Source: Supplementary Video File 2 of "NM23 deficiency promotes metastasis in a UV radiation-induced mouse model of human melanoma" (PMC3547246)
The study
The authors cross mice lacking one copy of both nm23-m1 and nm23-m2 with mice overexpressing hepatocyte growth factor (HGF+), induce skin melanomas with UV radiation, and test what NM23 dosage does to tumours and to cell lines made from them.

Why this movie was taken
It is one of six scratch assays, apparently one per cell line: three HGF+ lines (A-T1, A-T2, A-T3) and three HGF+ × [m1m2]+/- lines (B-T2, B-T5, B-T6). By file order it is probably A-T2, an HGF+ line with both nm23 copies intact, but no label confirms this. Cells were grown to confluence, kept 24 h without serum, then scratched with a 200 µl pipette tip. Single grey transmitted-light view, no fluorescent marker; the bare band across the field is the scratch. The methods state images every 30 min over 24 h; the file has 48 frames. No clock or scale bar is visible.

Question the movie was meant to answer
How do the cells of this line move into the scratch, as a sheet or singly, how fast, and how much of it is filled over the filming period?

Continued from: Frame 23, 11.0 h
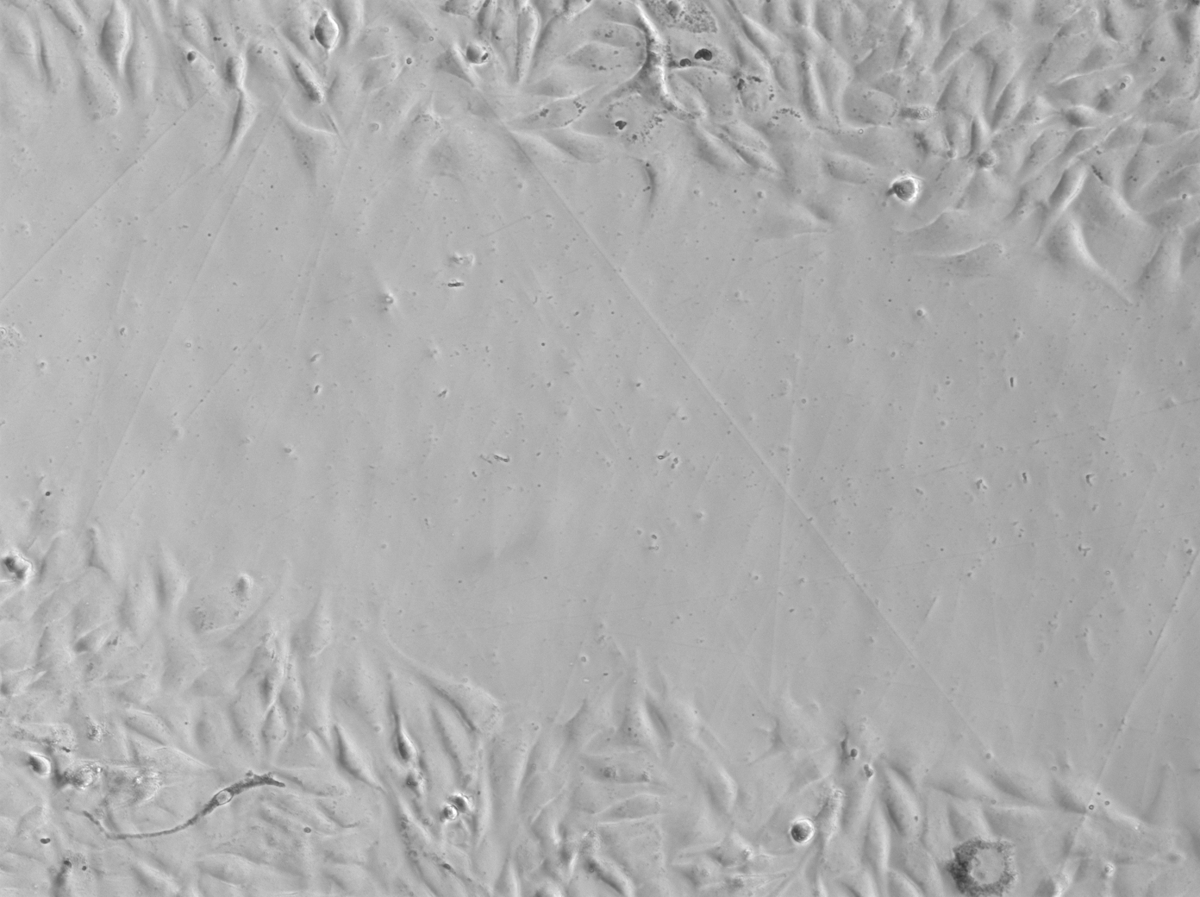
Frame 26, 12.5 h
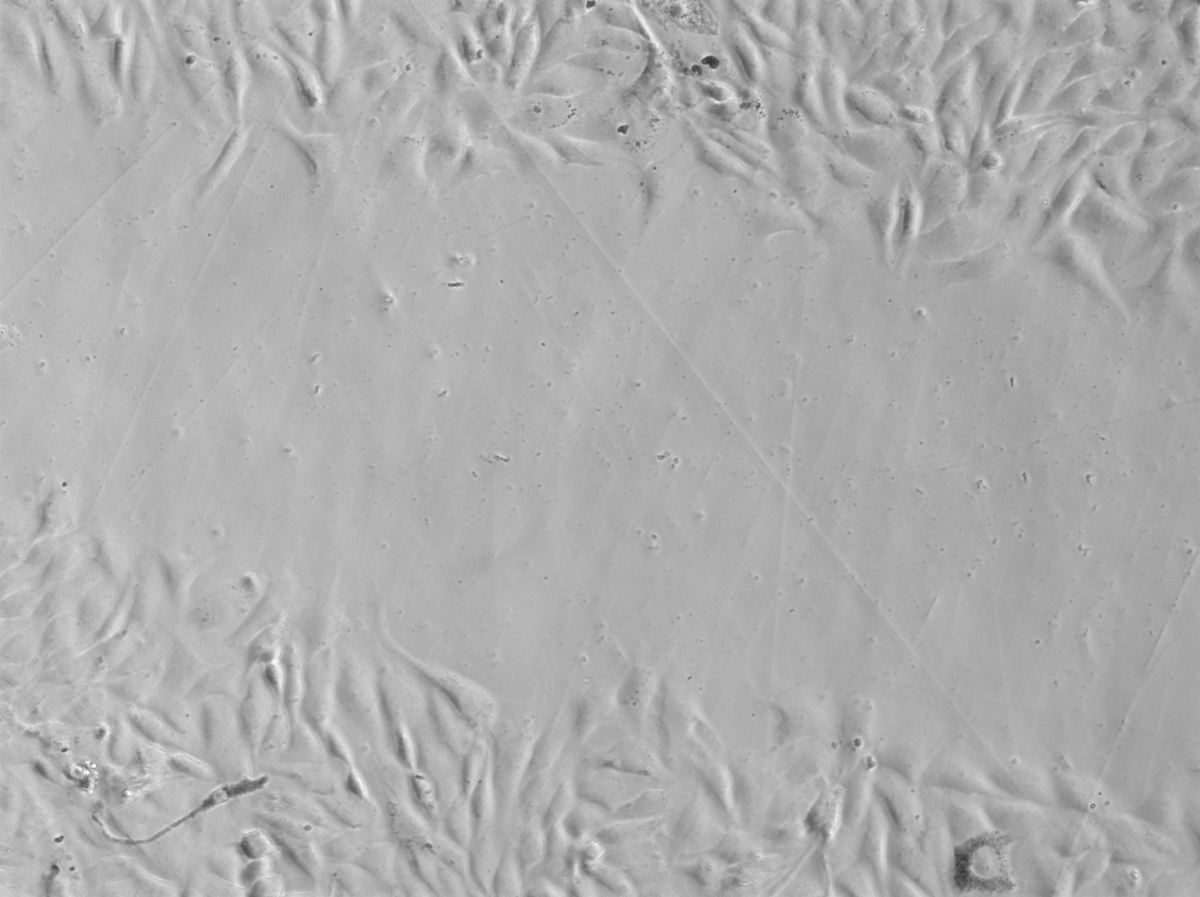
Divisions at the edge are placing new cells at the front while the front creeps on: the gap is now about a quarter narrower than at the start, though new cells and crawling cannot be separated in that gain. On the upper margin, the cell that was round at 11.0 h divides, and by 12.0 h its probable daughters lie side by side, stretched across the edge with tips toward the gap. A second upper-edge cell rounds by 11.5 h, is a pair by 12.0 h and has nearly flattened by 12.5 h without a clear gain.

Behind the lower margin, the cell round since 10.5 h splits only by 12.0 h, so its rounding was prolonged mitosis rather than lost adhesion. Another spindle divides into two cells in line along its former axis, probably because retained adhesions guide the spindle; in other cultured cells retraction fibres do this and lead daughters back into the mother's footprint (PMC7614879).

One upper-edge spindle lengthens singly into the gap, and a far-end lower cell does likewise, but the granular cell stalls and most substrate stays bare. The dark branched cell's front tip shortens and blunts while its swelling stays put: remodelling, not net travel.

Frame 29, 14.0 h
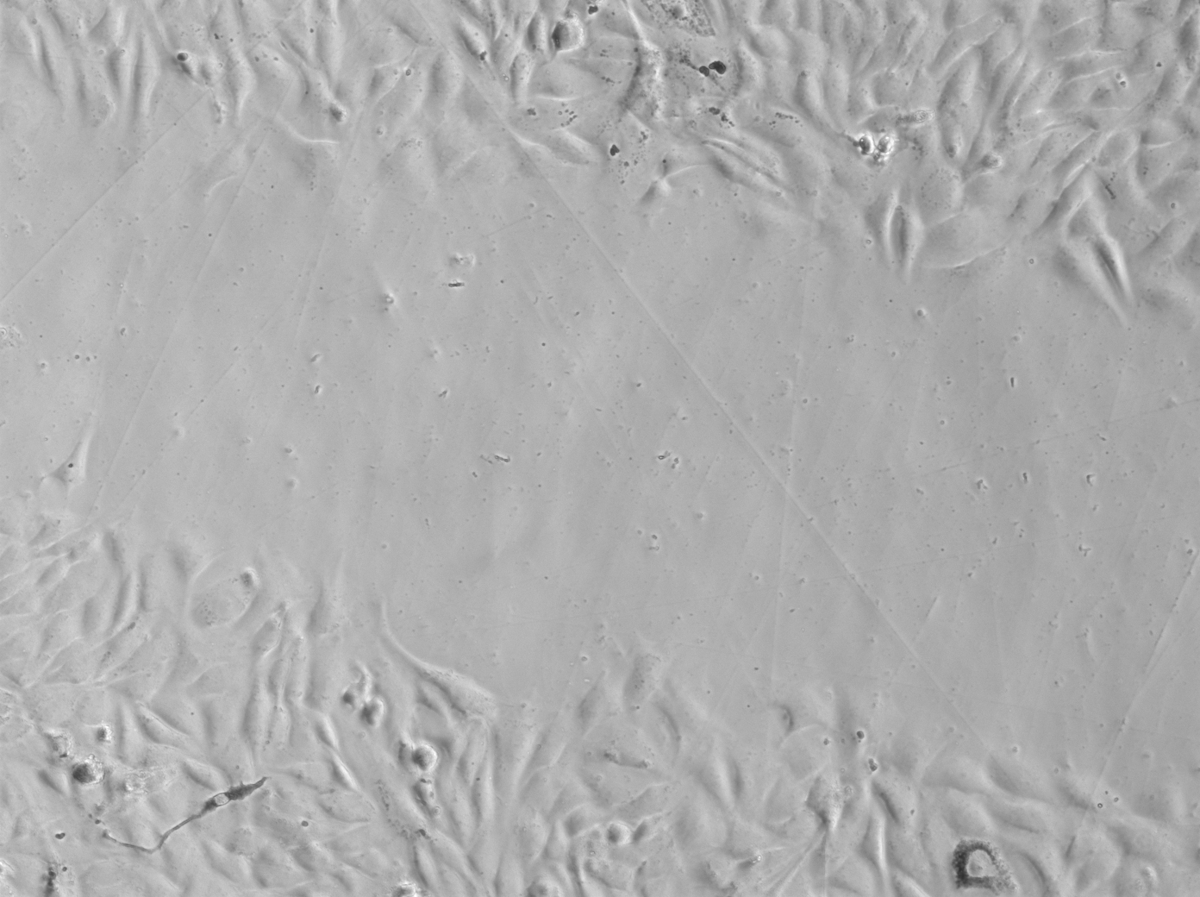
The edge cells keep leaving the motile state to divide, and where they respread decides whether the front gains ground. At the far end of the lower margin, a tapered edge cell gives way by 13.0 h to a bright cluster of round cells. Half an hour later, a probable daughter points into the gap and by 14.0 h extends beyond the old front, among the clearer gains so far. At the upper edge, a cell round at 13.0 h becomes a long spindle lying beside the established leader. It probably re-forms adhesions along its neighbour, though no clear pair appears.

By contrast, the curved cell beside the debris rounds, loses its forward process and respreads mostly sideways, leaving no advance; division is likely. Another upper spindle flattens and withdraws, so protrusions still do not last.

A bright, lobed cluster deeper in the upper monolayer could be division or blebbing death. The granular cell and dark branched cell barely move, and the wound stays wide open.

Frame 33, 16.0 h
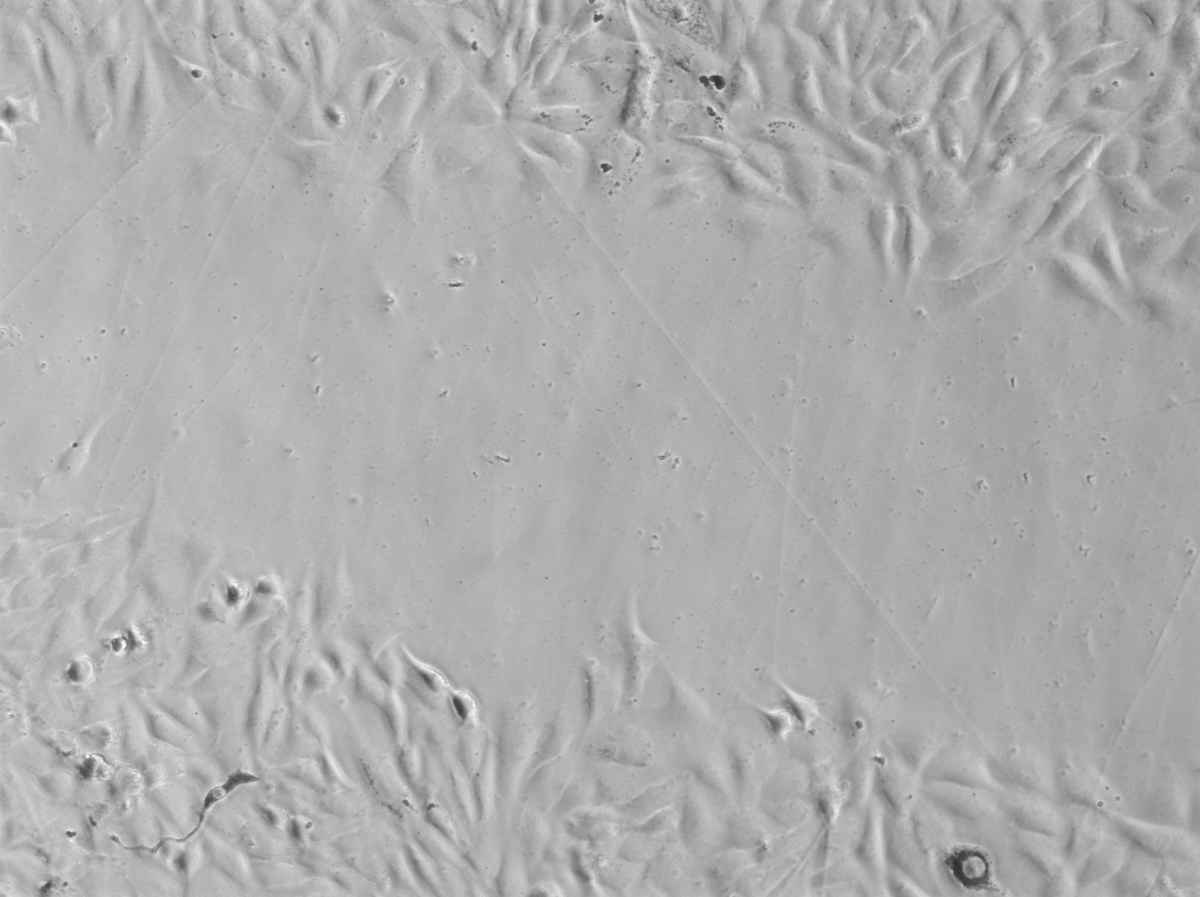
A cluster of divisions is now remodelling the lower front, so gained ground is partly lost as other cells crawl ahead. A long-tapered edge cell retracts and is round by 15.0 h; by 15.5 h it is a pair, and at 16.0 h the two lie in line along the margin, short of the old tip. Another edge cell rounds, splits and respreads on the same timetable. The stalled granular cell stays flat until 15.0 h, then a round cell and an oval neighbour occupy its place, followed by several small bodies. Division is likely, and preparation for it may have contributed to the stall.

Between these sites, one spindle sends a clearly longer taper into the gap, and a thin process emerges nearer the far end. The leading probable daughter there narrows its rear and inches forward almost alone, supporting single-cell movement.

The upper lobed cluster was gone by 14.5 h, with flatter cells there, favouring division over death. A new lobed body behind the lower front remains ambiguous. The wound stays wide open.

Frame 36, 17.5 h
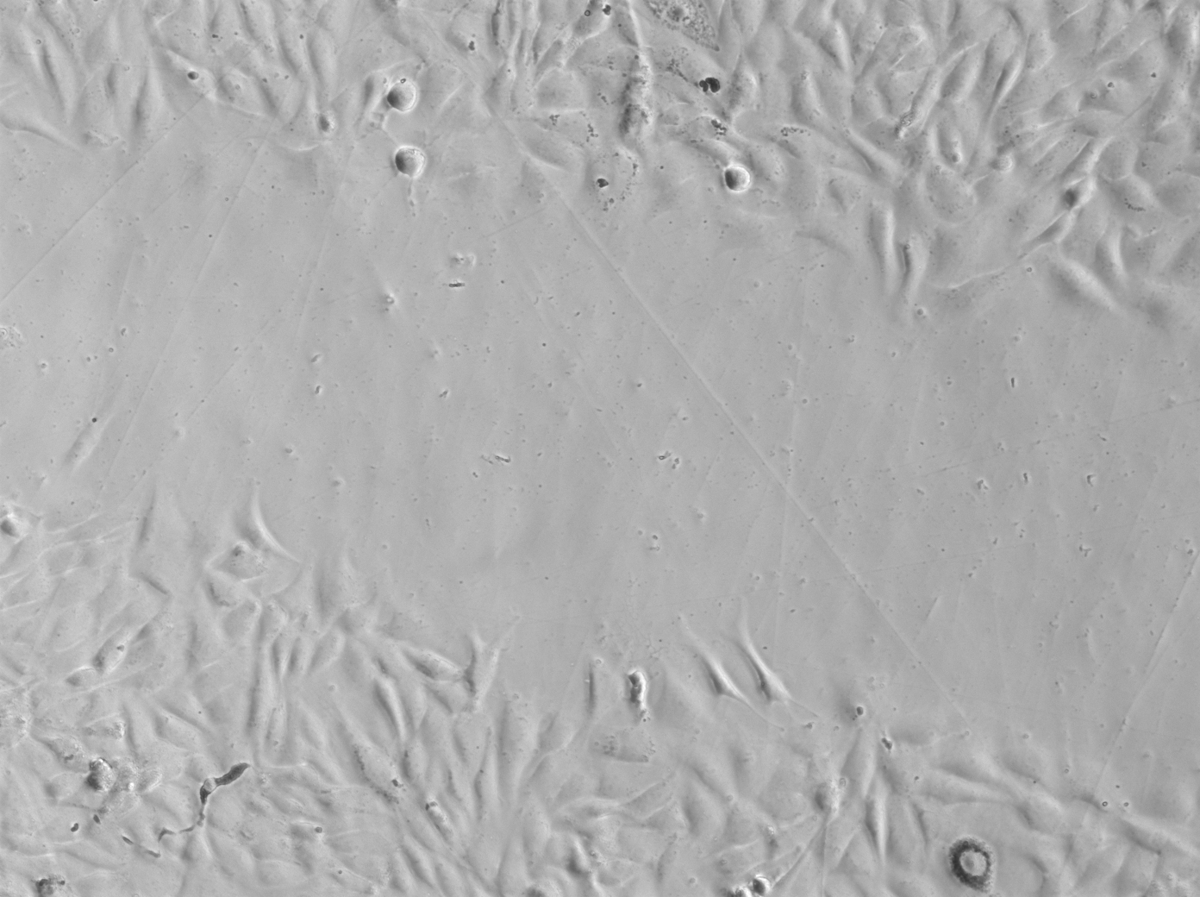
The products of the last division wave are respreading into free substrate, so division now gives the lower front some of its clearest gains. One bright pair separates by 16.5 h into two spindles that re-polarise side by side, and their long tapers point into the gap by 17.5 h. The pair lying along the margin flattens, and one probable daughter turns and forks toward the wound. Nearer the far end, the cluster of round bodies becomes flat cells and a pointed leader, favouring division over death. The gap is about a third narrower than at the start.

Other edge cells are lost or leave the motile state. The spindle with the longest taper abruptly collapses by 17.0 h into a bright, beaded body with fragments left along its former outline; unlike the mitotic cells it does not become a smooth sphere, so it is probably dying. At the upper edge, three cells round up in the last half hour, one leaving what look like retraction fibres. Deeper there, a spindle rounds at 17.0 h and by 17.5 h is two bodies in line along its old axis, so it has probably divided.

The isolated far-end cell still inches forward, carrying a dark particle. The dark branched cell's rear process thins into beads, so it may be degenerating rather than simply withdrawing.

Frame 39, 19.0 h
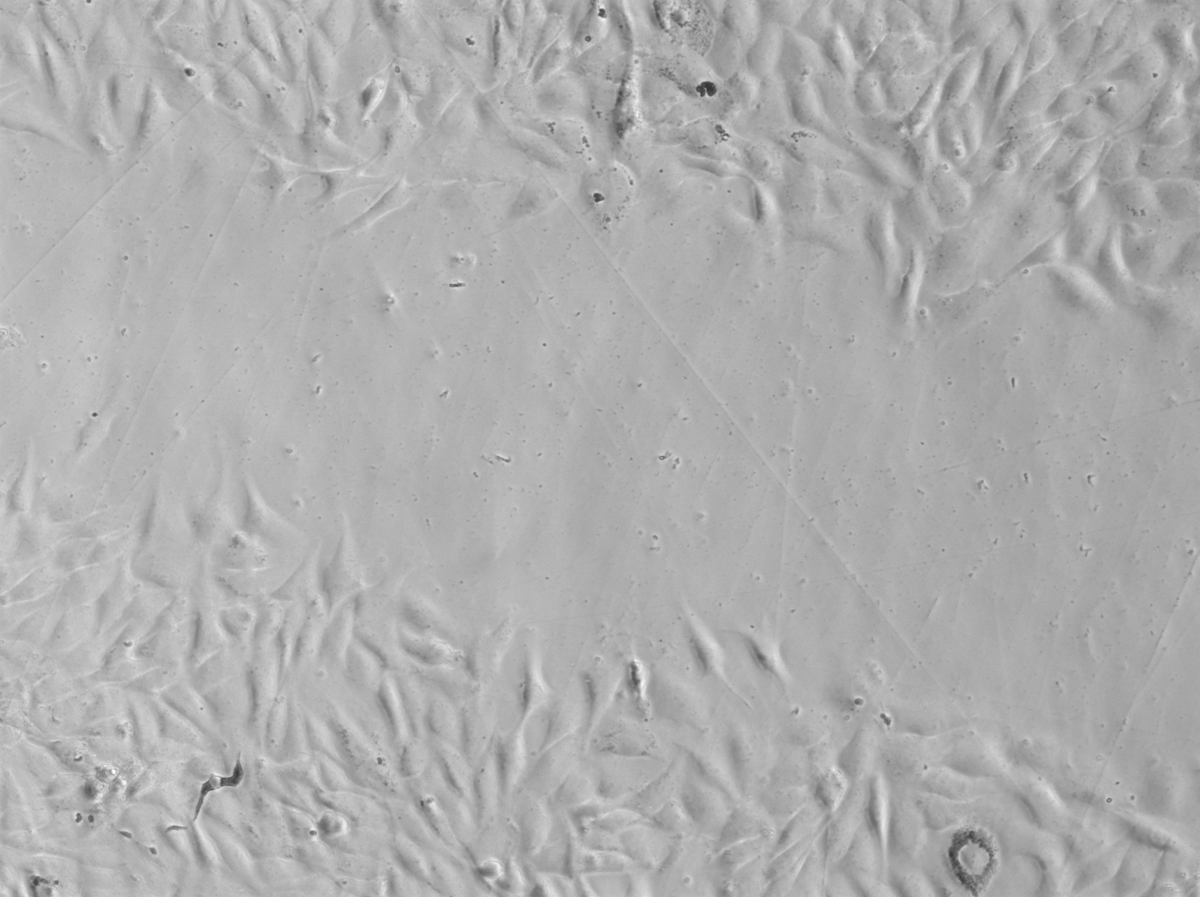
The front is advancing at one of its fastest rates so far, about 3% of the starting gap per hour, as daughters of recent divisions respread on both margins; the gap is now well over a third narrower than at the start. The three cells that rounded at the upper edge were in mitosis: each gives way to a pair by 18.0 h, and the products flatten over the next hour. Two of these divisions put a probable daughter toward open substrate; one daughter steadily lengthens and angles into the gap. A neighbouring edge cell, still flat at 18.0 h, becomes a bright lobed cluster by 18.5 h and flat, branching cells by 19.0 h, so division is likelier than death. Their thin processes run mostly along the margin, perhaps because neighbours offer adhesion there.

The lower front does the same: a round pair at 18.5 h becomes elongated within half an hour, with a taper entering the gap, and a rounded far-end cell respreads as a wound-pointing spindle. The side-by-side sister spindles, however, shorten their tapers, so their earlier gain was only partly held. The isolated far-end cell nearly stalls. Single cells still gain and lose ground independently, yet together they move both margins forward.

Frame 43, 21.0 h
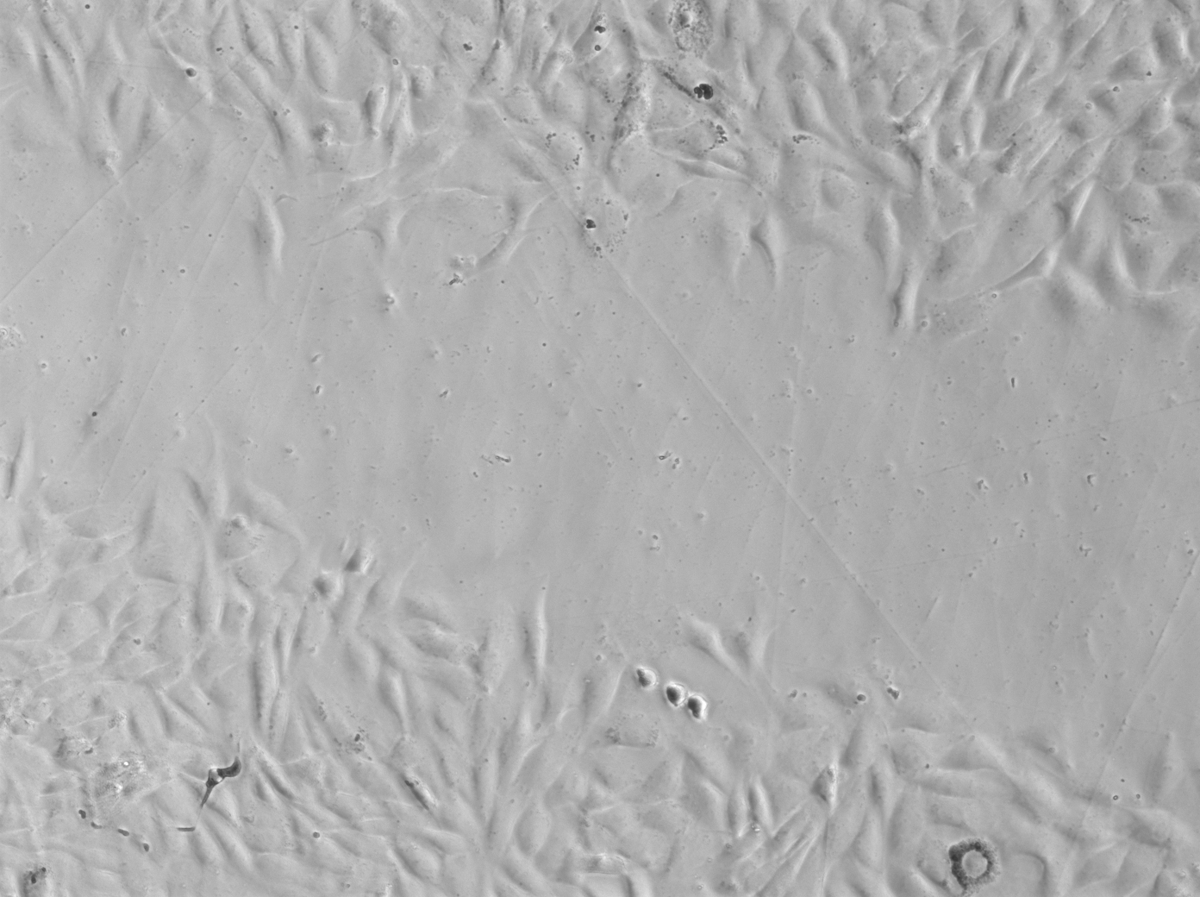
The upper front now makes some of its clearest gains, because individual edge cells turn from lying along the margin to pointing across it. A flat edge cell rounds at 19.5 h, and an elongated cell, probably a daughter, takes its place by 20.0 h. By 21.0 h it reaches loose debris, whose pieces have drawn together, suggesting traction by its process. Two neighbours that lay along the edge now extend into the gap, so that orientation was temporary. This margin supplies most of the interval's advance, and about three fifths of the starting gap is left.

On the lower front, one spindle brings its body as well as its taper forward, true single-cell travel. A tapered neighbour loses its shape, is a bright lobed pair by 20.5 h and is already respreading, one product toward the gap. The side-by-side sisters only broaden.

The compact lower-edge cell that collapsed at 17.0 h shrinks further without splitting, which supports death. The two bright bodies now beside it probably come from a neighbour that was elongated at 20.5 h. Deeper, the dark branched cell's rear process has broken into separate fragments that stay where it lay, leaving a shorter, denser body: degeneration or severing now seems likelier than ordinary retraction.

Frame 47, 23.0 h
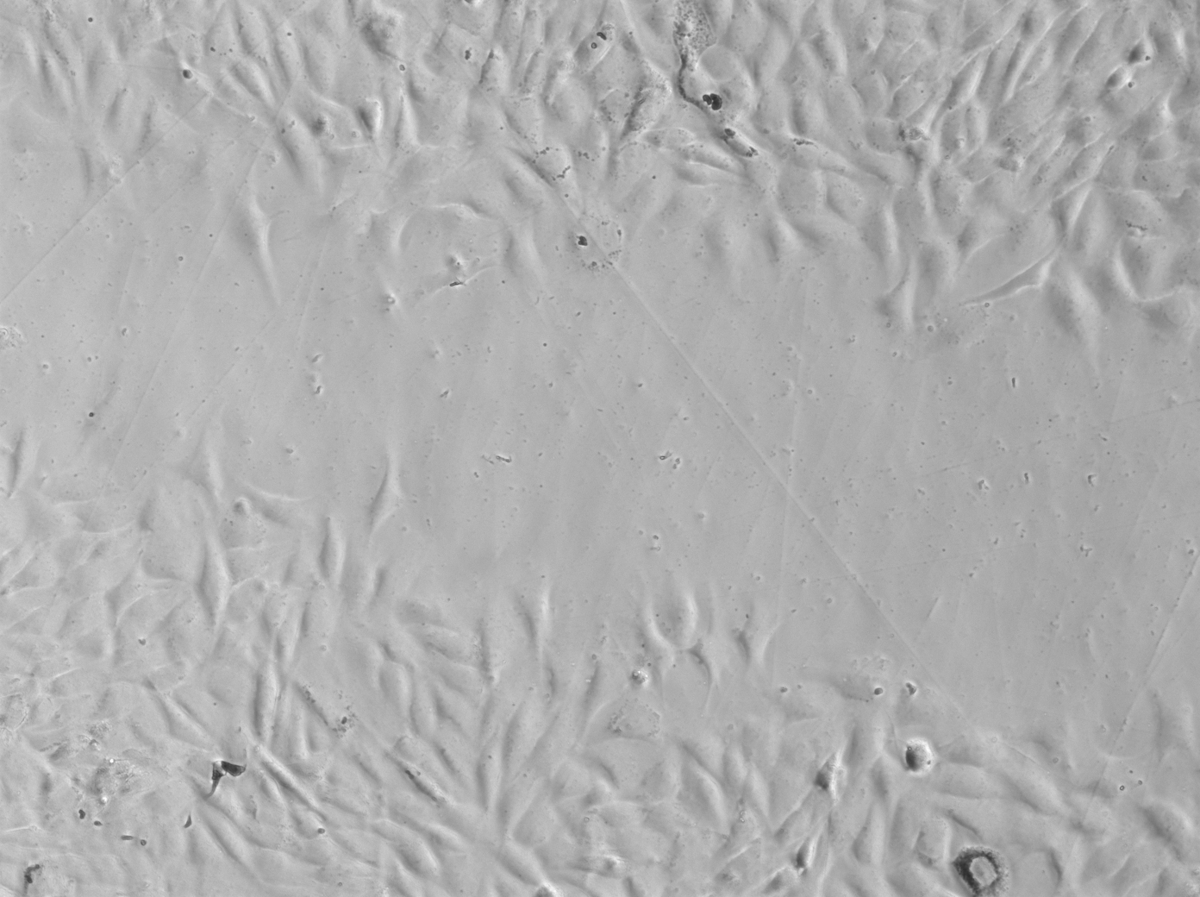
Both margins advance strongly in this interval, and the gap is now nearly half closed. Respreading daughters supply the lower front's most visible gain. The bright lobed pair flattens by 21.5 h, and a spindle, probably one of its products, emerges and crawls ahead of all its neighbours within an hour, then slows by 23.0 h. Fresh adhesion to open substrate probably lets it re-polarise across the wound.

The two bright bodies beside the compact cell also flatten into wound-pointing cells, confirming them as daughters. The compact cell leaves only a small refractile remnant, as expected if it died.

Along the upper front, one edge cell grows a long taper into the gap, but the cell that reached the debris pulls back upright, and the established leader becomes blunter. A lobed cluster there flattens within half an hour, and a granule-bearing cell rounds and re-elongates, its dark granules travelling with it, so they are probably pigment or engulfed material. Other cells are still rounding or dividing. Individual reversals therefore do not stop the front as a whole; it stays ragged, with few cells detaching and no smooth-edged sheet.

